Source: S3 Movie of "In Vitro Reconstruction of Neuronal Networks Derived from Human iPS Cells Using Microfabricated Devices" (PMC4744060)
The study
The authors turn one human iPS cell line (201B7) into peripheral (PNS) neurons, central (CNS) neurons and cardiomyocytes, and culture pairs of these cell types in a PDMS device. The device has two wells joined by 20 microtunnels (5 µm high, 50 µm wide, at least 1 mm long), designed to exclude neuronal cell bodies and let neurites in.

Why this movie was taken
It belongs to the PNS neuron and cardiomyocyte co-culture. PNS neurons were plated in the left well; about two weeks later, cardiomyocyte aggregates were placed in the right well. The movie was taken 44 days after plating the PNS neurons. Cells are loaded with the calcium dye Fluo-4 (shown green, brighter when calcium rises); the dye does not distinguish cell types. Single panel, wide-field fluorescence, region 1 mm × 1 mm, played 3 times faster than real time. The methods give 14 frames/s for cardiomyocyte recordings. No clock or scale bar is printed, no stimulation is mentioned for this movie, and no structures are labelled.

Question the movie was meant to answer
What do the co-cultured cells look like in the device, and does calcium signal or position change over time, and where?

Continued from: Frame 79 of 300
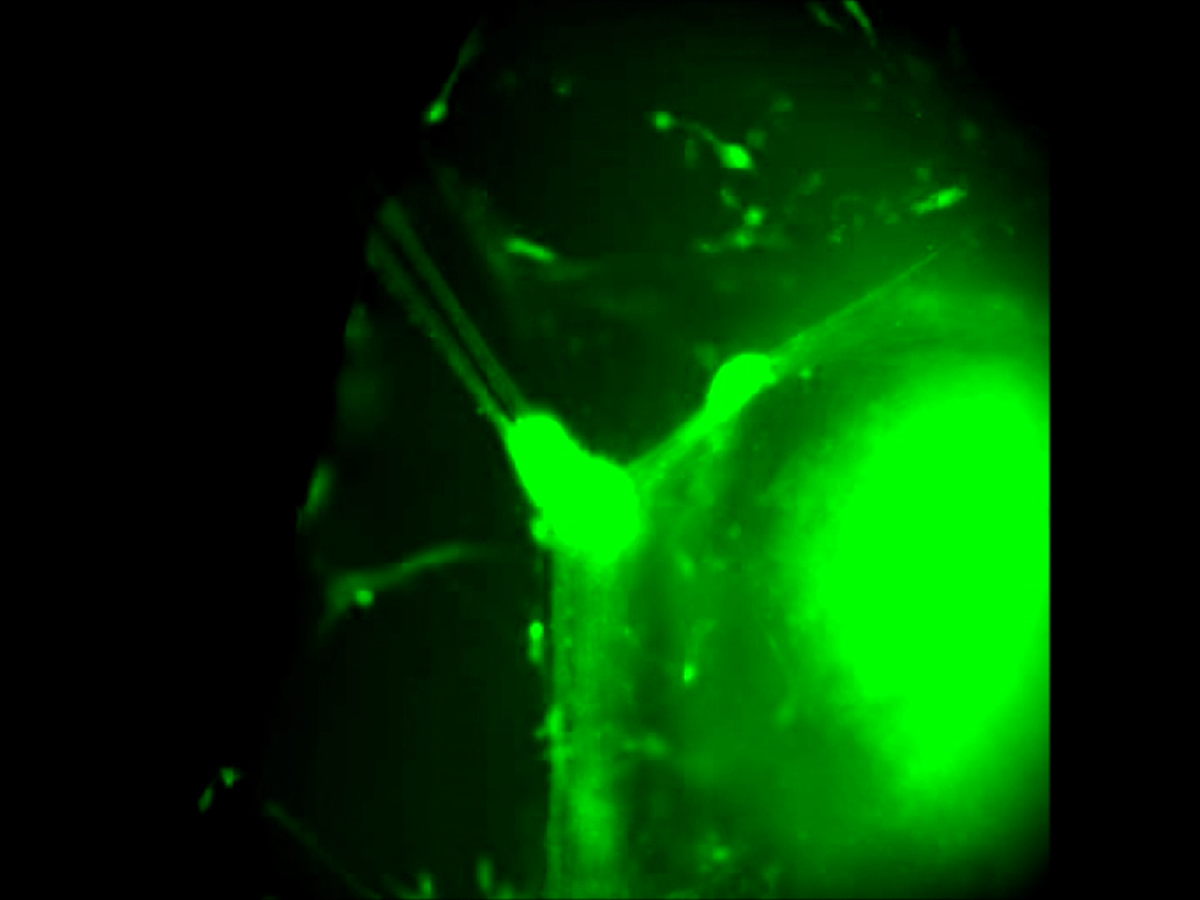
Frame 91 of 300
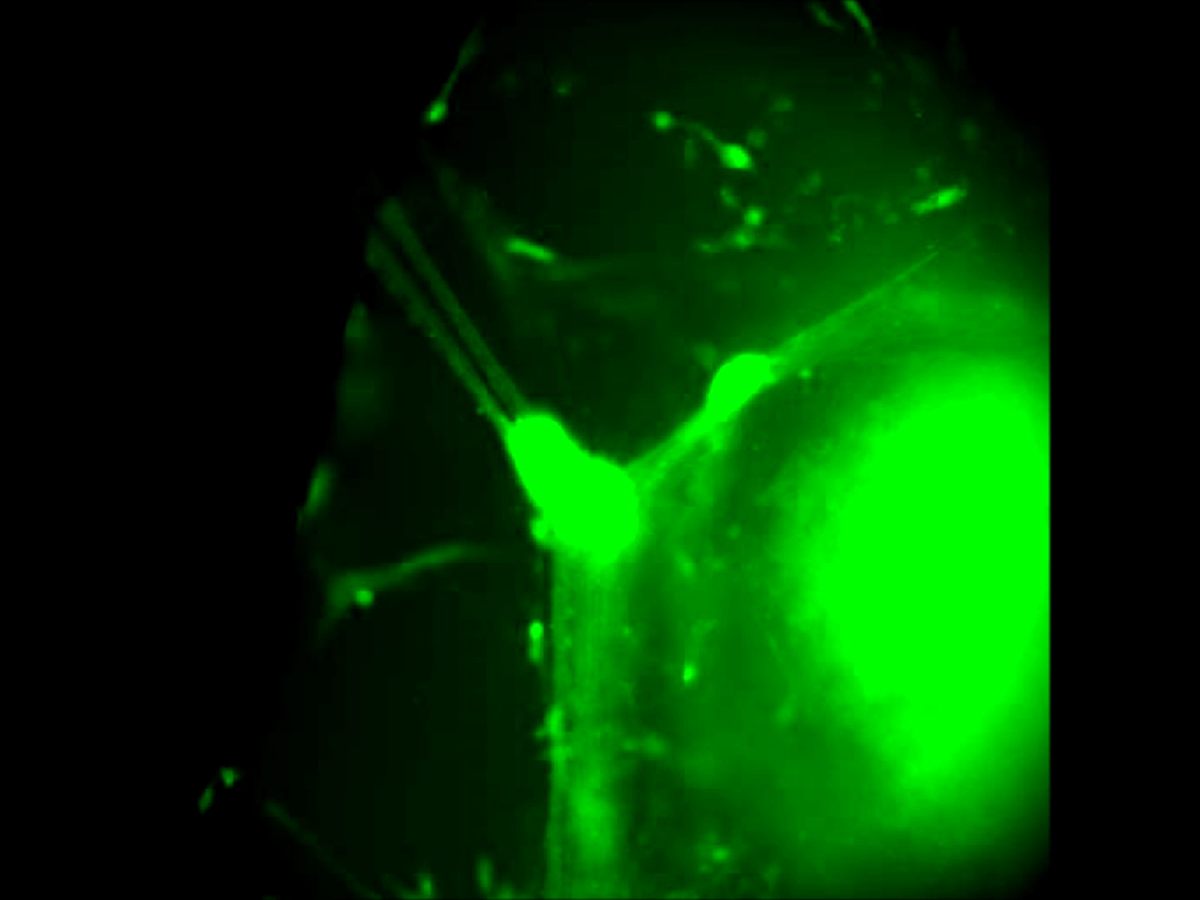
The cardiac tissue stays in diastole and does not fire the expected fifth beat. Counting from the fourth onset at about frame 61, the pause has lasted about 30 frames, or roughly 3.0 s if one frame is 0.1 s, against about 1.8 s for earlier cycles. Fluo-4 shows no rise around the aggregate or in the adjoining sheet, the cord stays straight and the upper border does not draw inward. With calcium and tension both at rest, the pause looks like missing or delayed excitation rather than calcium release without contraction.

The steady pacemaker I inferred from three equal intervals is therefore too strong. Diastolic depolarisation may be failing to reach threshold, or an impulse may not be escaping its pacemaker site; beat intervals also vary spontaneously in cultured iPS-derived cardiomyocytes (PMC6773847). Acetylcholine from axons could slow pacing by opening GIRK potassium channels, as a cholinergic drug does in atrial-like iPS-derived cardiomyocytes (PMC6679373), but no neuronal transient is visible, so that remains a guess.

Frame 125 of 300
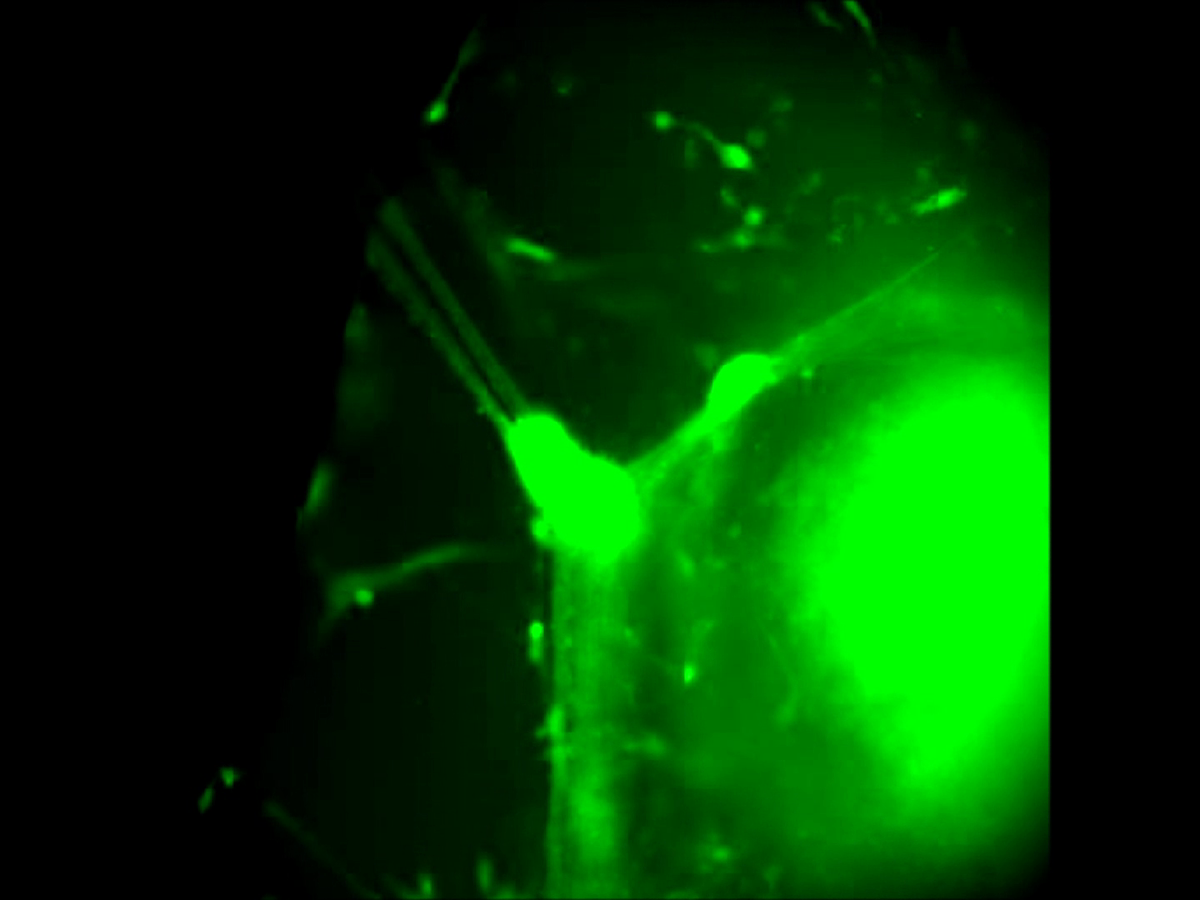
The cardiac tissue ends its long diastole at about frame 95 and fires again at frame 113, so beating resumes at the earlier pace. Fluo-4 jumps around the aggregate and in the adjoining sheet at frame 95; the small cluster and the cord's far end are pulled by frames 97–101 and recover. The next rise is partial at frame 113 and high by 115–117, with the pull greatest near frame 119. By frame 125 the cord is almost straight and most of the calcium rise is gone. Calcium release and contraction are still coupled, and the pause did not reflect lasting failure of either.

The pause lasted about 34 frames, or 3.4 s if one frame is 0.1 s, slightly less than two earlier cycles. That could be a pacemaker that kept firing while one impulse failed to spread, or a single slow diastolic depolarisation. The first beat after it raises Fluo-4 slightly more, about 21% against 19%, from a lower diastolic level, yet pulls the small cluster no farther than before. Distant cells stay steady, and no visible neuronal transient precedes recovery.

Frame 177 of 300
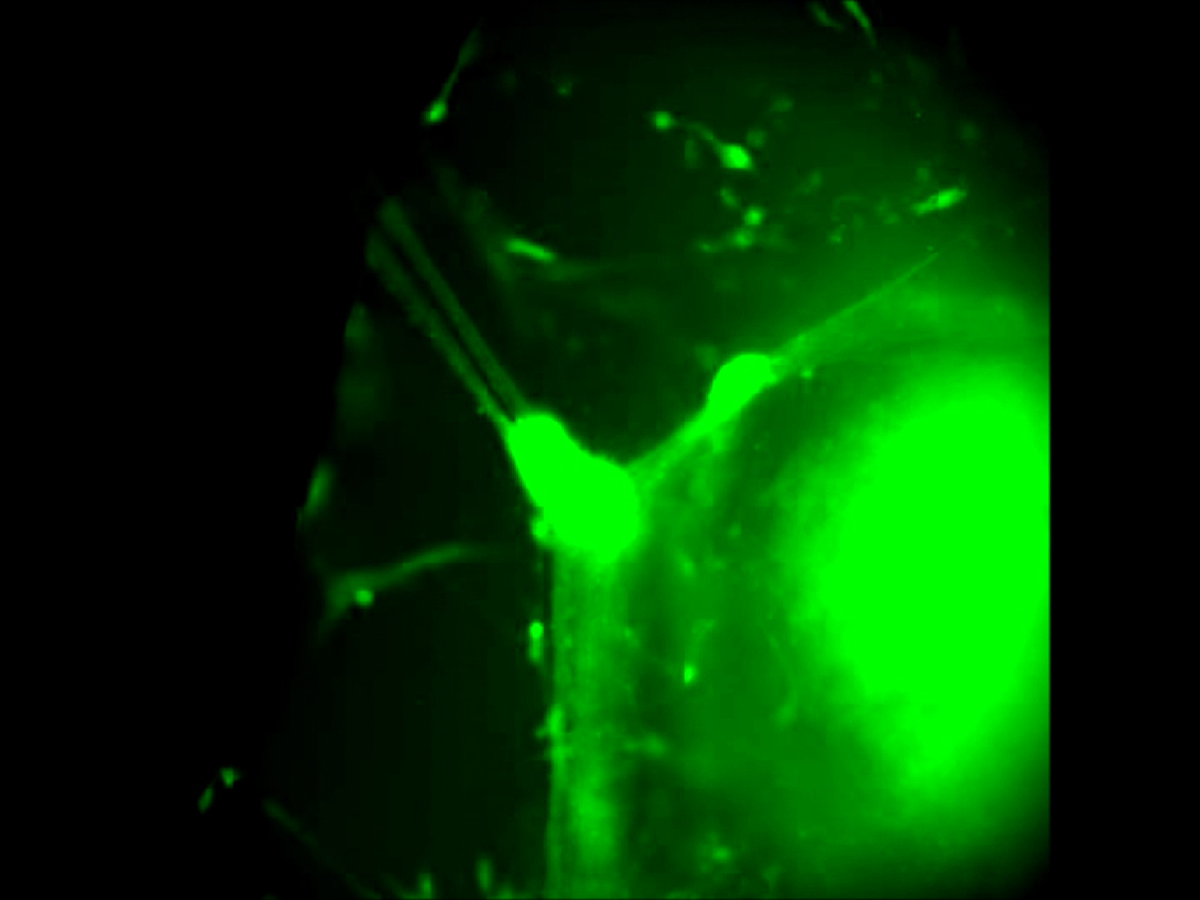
The cardiac tissue beats three times in this interval and returns to rest after each. Fluo-4 rises around the aggregate and in the adjoining sheet at about frames 131, 149 and 165, and each rise is followed about one image later by movement of the small cluster and cord. In the last of these, the signal is high by frame 167, the pull is greatest at 171–173, and both have almost recovered by frame 177. The onsets lie 16–18 frames apart, so the tissue has kept close to its earlier rhythm since the pause ended.

Resting brightness drifts slowly downward, but the dim background fades too, so bleaching is likely and falling resting calcium need not be. There is no sign of calcium accumulating from beat to beat, which fits SERCA and the sodium–calcium exchanger balancing entry and release. The cords and clusters regain their positions, which fits elastic loading without lasting detachment.

Distant cells hold their positions, and no separate neuronal transient appears.

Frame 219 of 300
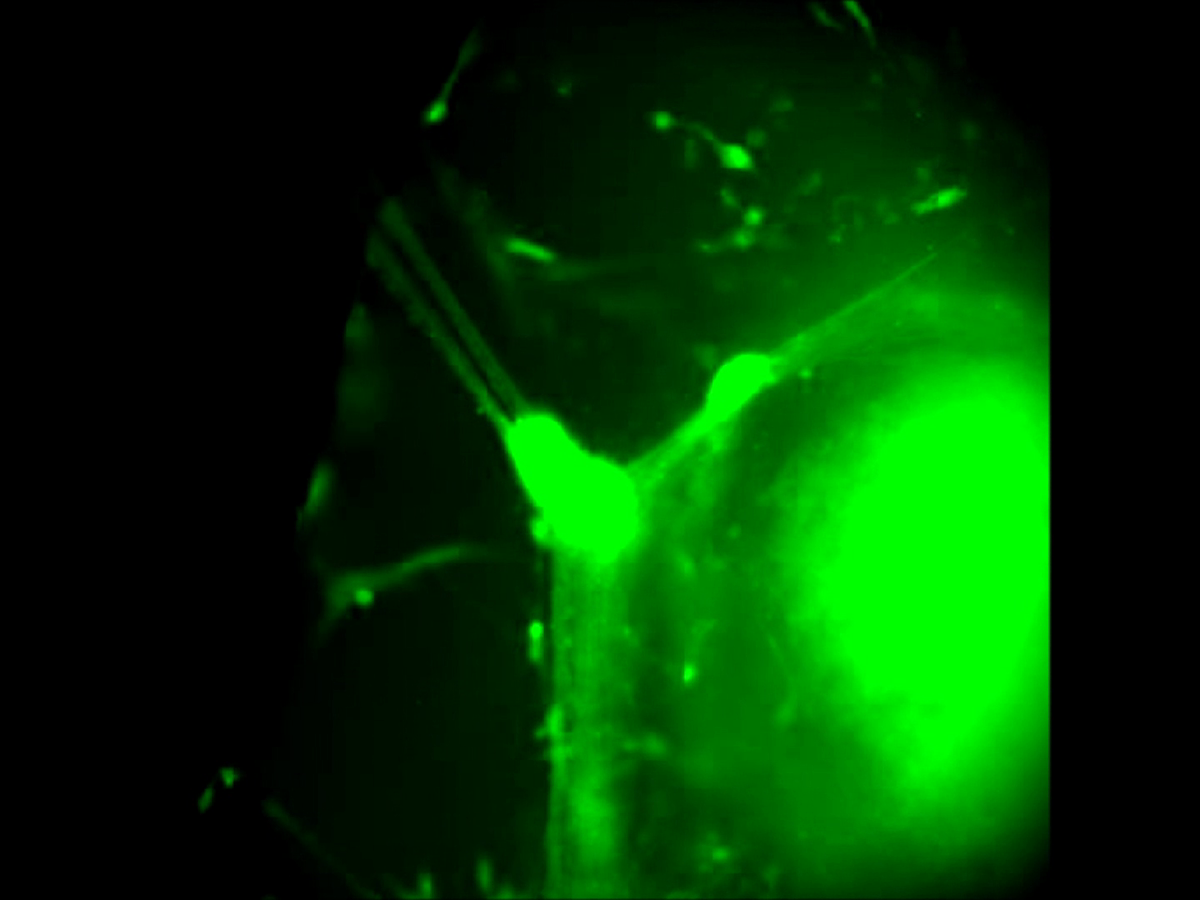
The cardiac tissue beats twice more and returns to diastole. Fluo-4 climbs around the aggregate and in the adjoining sheet at about frame 183, and again from a faint rise at frame 201 to a clear one at 203, then fades through 219. In the second beat the small cluster and cord begin to move at frame 203, are pulled furthest at 207–209 and are nearly back by 213–215, so activation and unloading keep the order of earlier beats. About 90% of the calcium rise has gone when the load comes off.

The onsets are about 18 frames apart, which makes six nearly equal intervals since the pause, about 1.8 s each if one frame is 0.1 s. The pacemaker therefore regained its earlier rate at once and has held it, so the pause looks like a single missed or delayed beat and not a lasting slowing. This regularity alone cannot show whether the pacemaker kept firing silently during the pause.

Distant cells hold their positions, and no separate neuronal transient accompanies the beats.

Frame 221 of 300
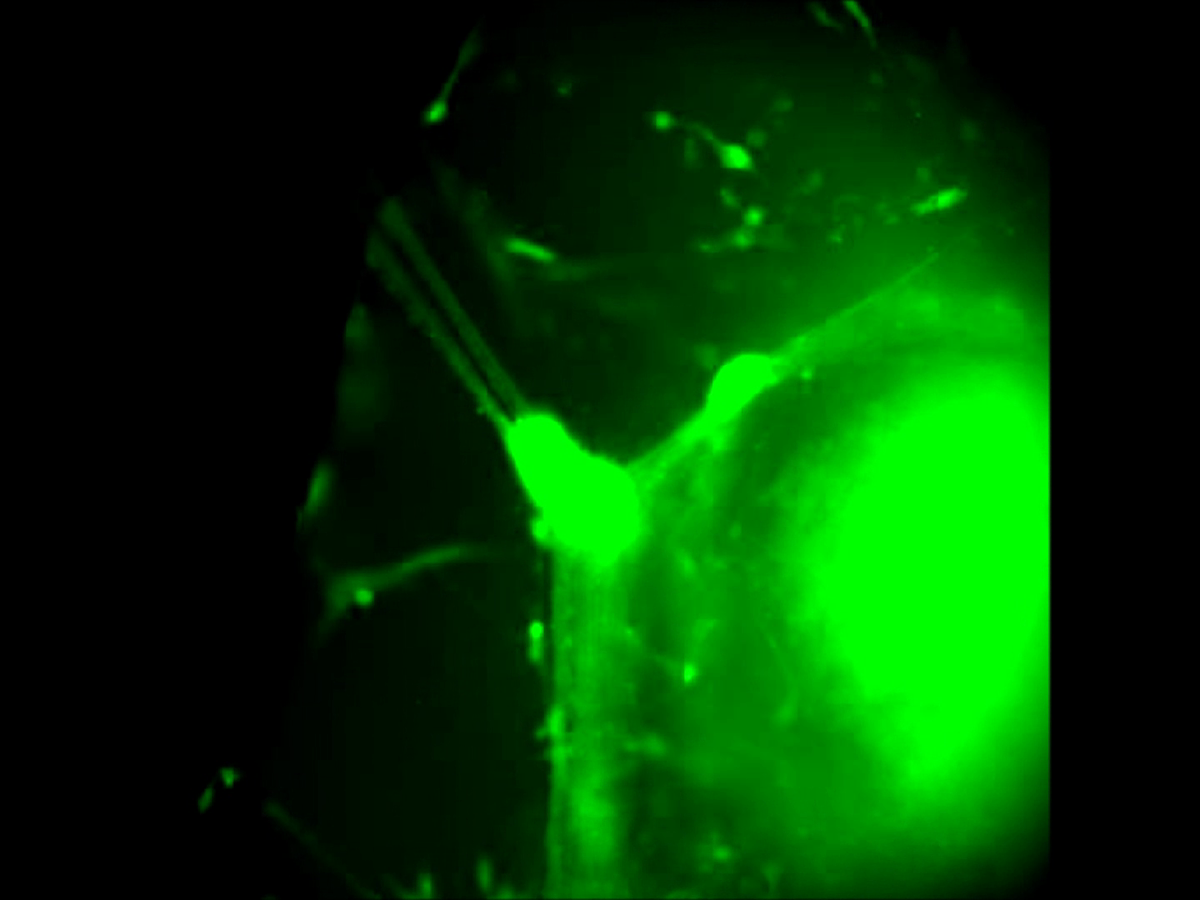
The cardiac tissue starts another beat right on the heels of the last recovery. Fluo-4 is still at its diastolic level in frames 219-220, then jumps by frame 221 around the aggregate and throughout the adjoining sheet. This is abrupt, within one image or about 0.2 s if one frame is 0.1 s, as expected when L-type calcium entry triggers sarcoplasmic reticulum release. Conduction in iPS-derived cardiomyocyte layers was about 9–11 cm/s in one study (PMC7844414), so an impulse could cross this tissue between two images, hiding any origin.

The small cluster has barely moved and the cord's far end is at most slightly bowed, so calcium again leads substantial shortening.

Onset falls about 18 frames after the last, continuing the regular run that followed the pause. The pacemaker is therefore still at its earlier rate, though this cannot show that it kept time through the pause. Distant cells stay steady, and no separate neuronal transient precedes the rise.

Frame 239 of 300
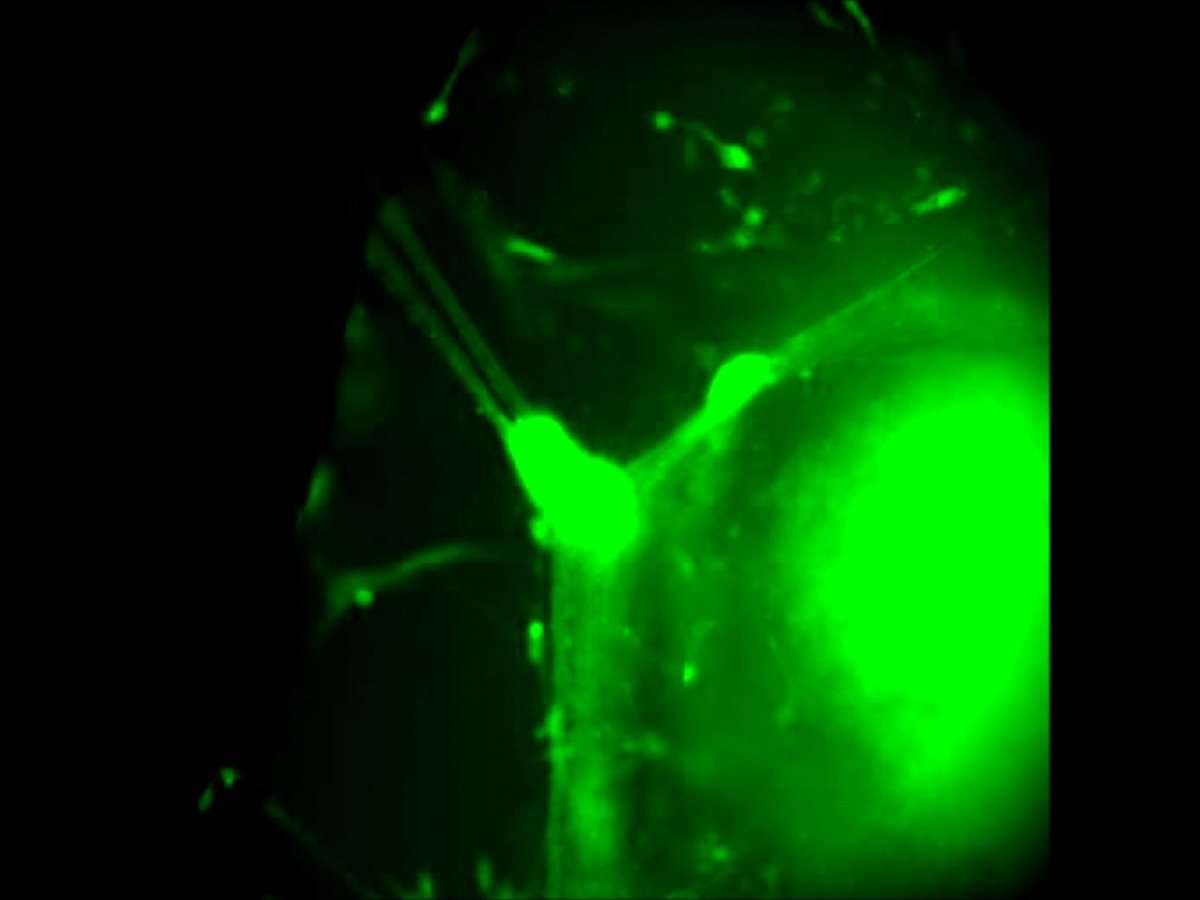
The cardiac tissue carries the calcium rise seen at frame 221 through to a full beat and returns to diastole. Fluo-4 peaks around the aggregate and in the adjoining sheet at frames 223–224, then falls gradually to frame 239. The slow fall again fits SERCA and sodium–calcium exchange working against a finished release.

Shortening is as strong as in earlier beats: the small cluster is pulled about 4–5 µm and the cord's far end about 6 µm around frames 225–227, with the aggregate's upper border drawn inward by 227–229. Both attachments are nearly back by frames 231–233, when roughly nine-tenths of the calcium rise has gone. Tension therefore ends near the end of calcium clearance, and only a faint tail of Fluo-4 remains afterwards.

At the usual 18-frame spacing, another beat is due at about frame 239. Frame 239 shows no clear rise, which is too early to call a second pause. Distant cells and the large cluster's far cords stay steady, so this cycle adds no evidence of neuronal activity.

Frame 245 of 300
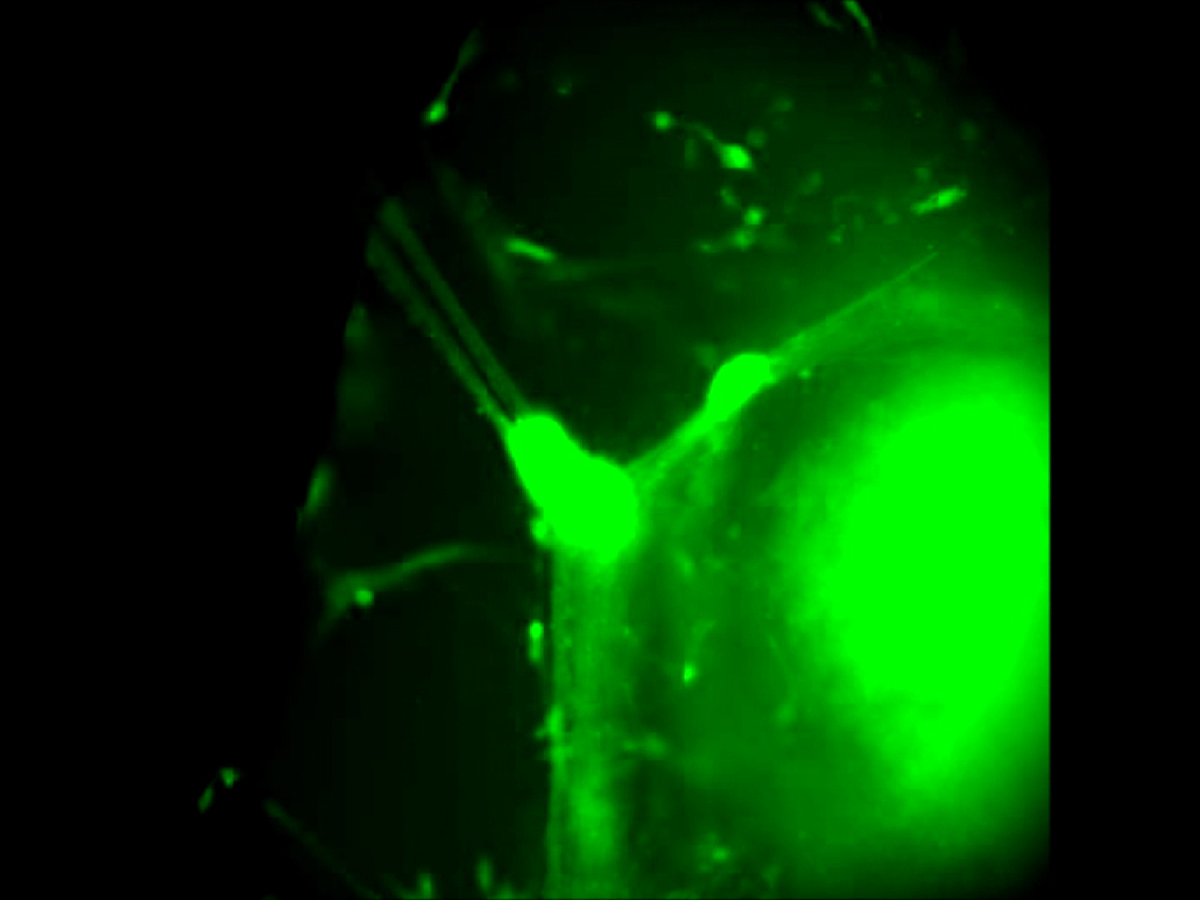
The cardiac tissue stays in diastole and misses the window in which its next beat was expected. The last calcium onset was at about frame 221, so by frame 245 about 24 frames have passed, or 2.4 s if one frame is 0.1 s, against about 1.8 s for the regular cycles. Fluo-4 around the aggregate and in the adjoining sheet holds steady or fades very slightly, consistent with the end of calcium clearance and slow bleaching. The cord stays straight and the small cluster and upper border do not move, so no beat occurs without a visible calcium signal.

Like the earlier pause, this looks like late or failed excitation: the pacemaker may be depolarising slowly, or its impulse may not be spreading. It follows seven nearly equal intervals with no progressive slowing, so the failure is abrupt. Distant cells are unchanged, and no visible neuronal transient accompanies the delay.

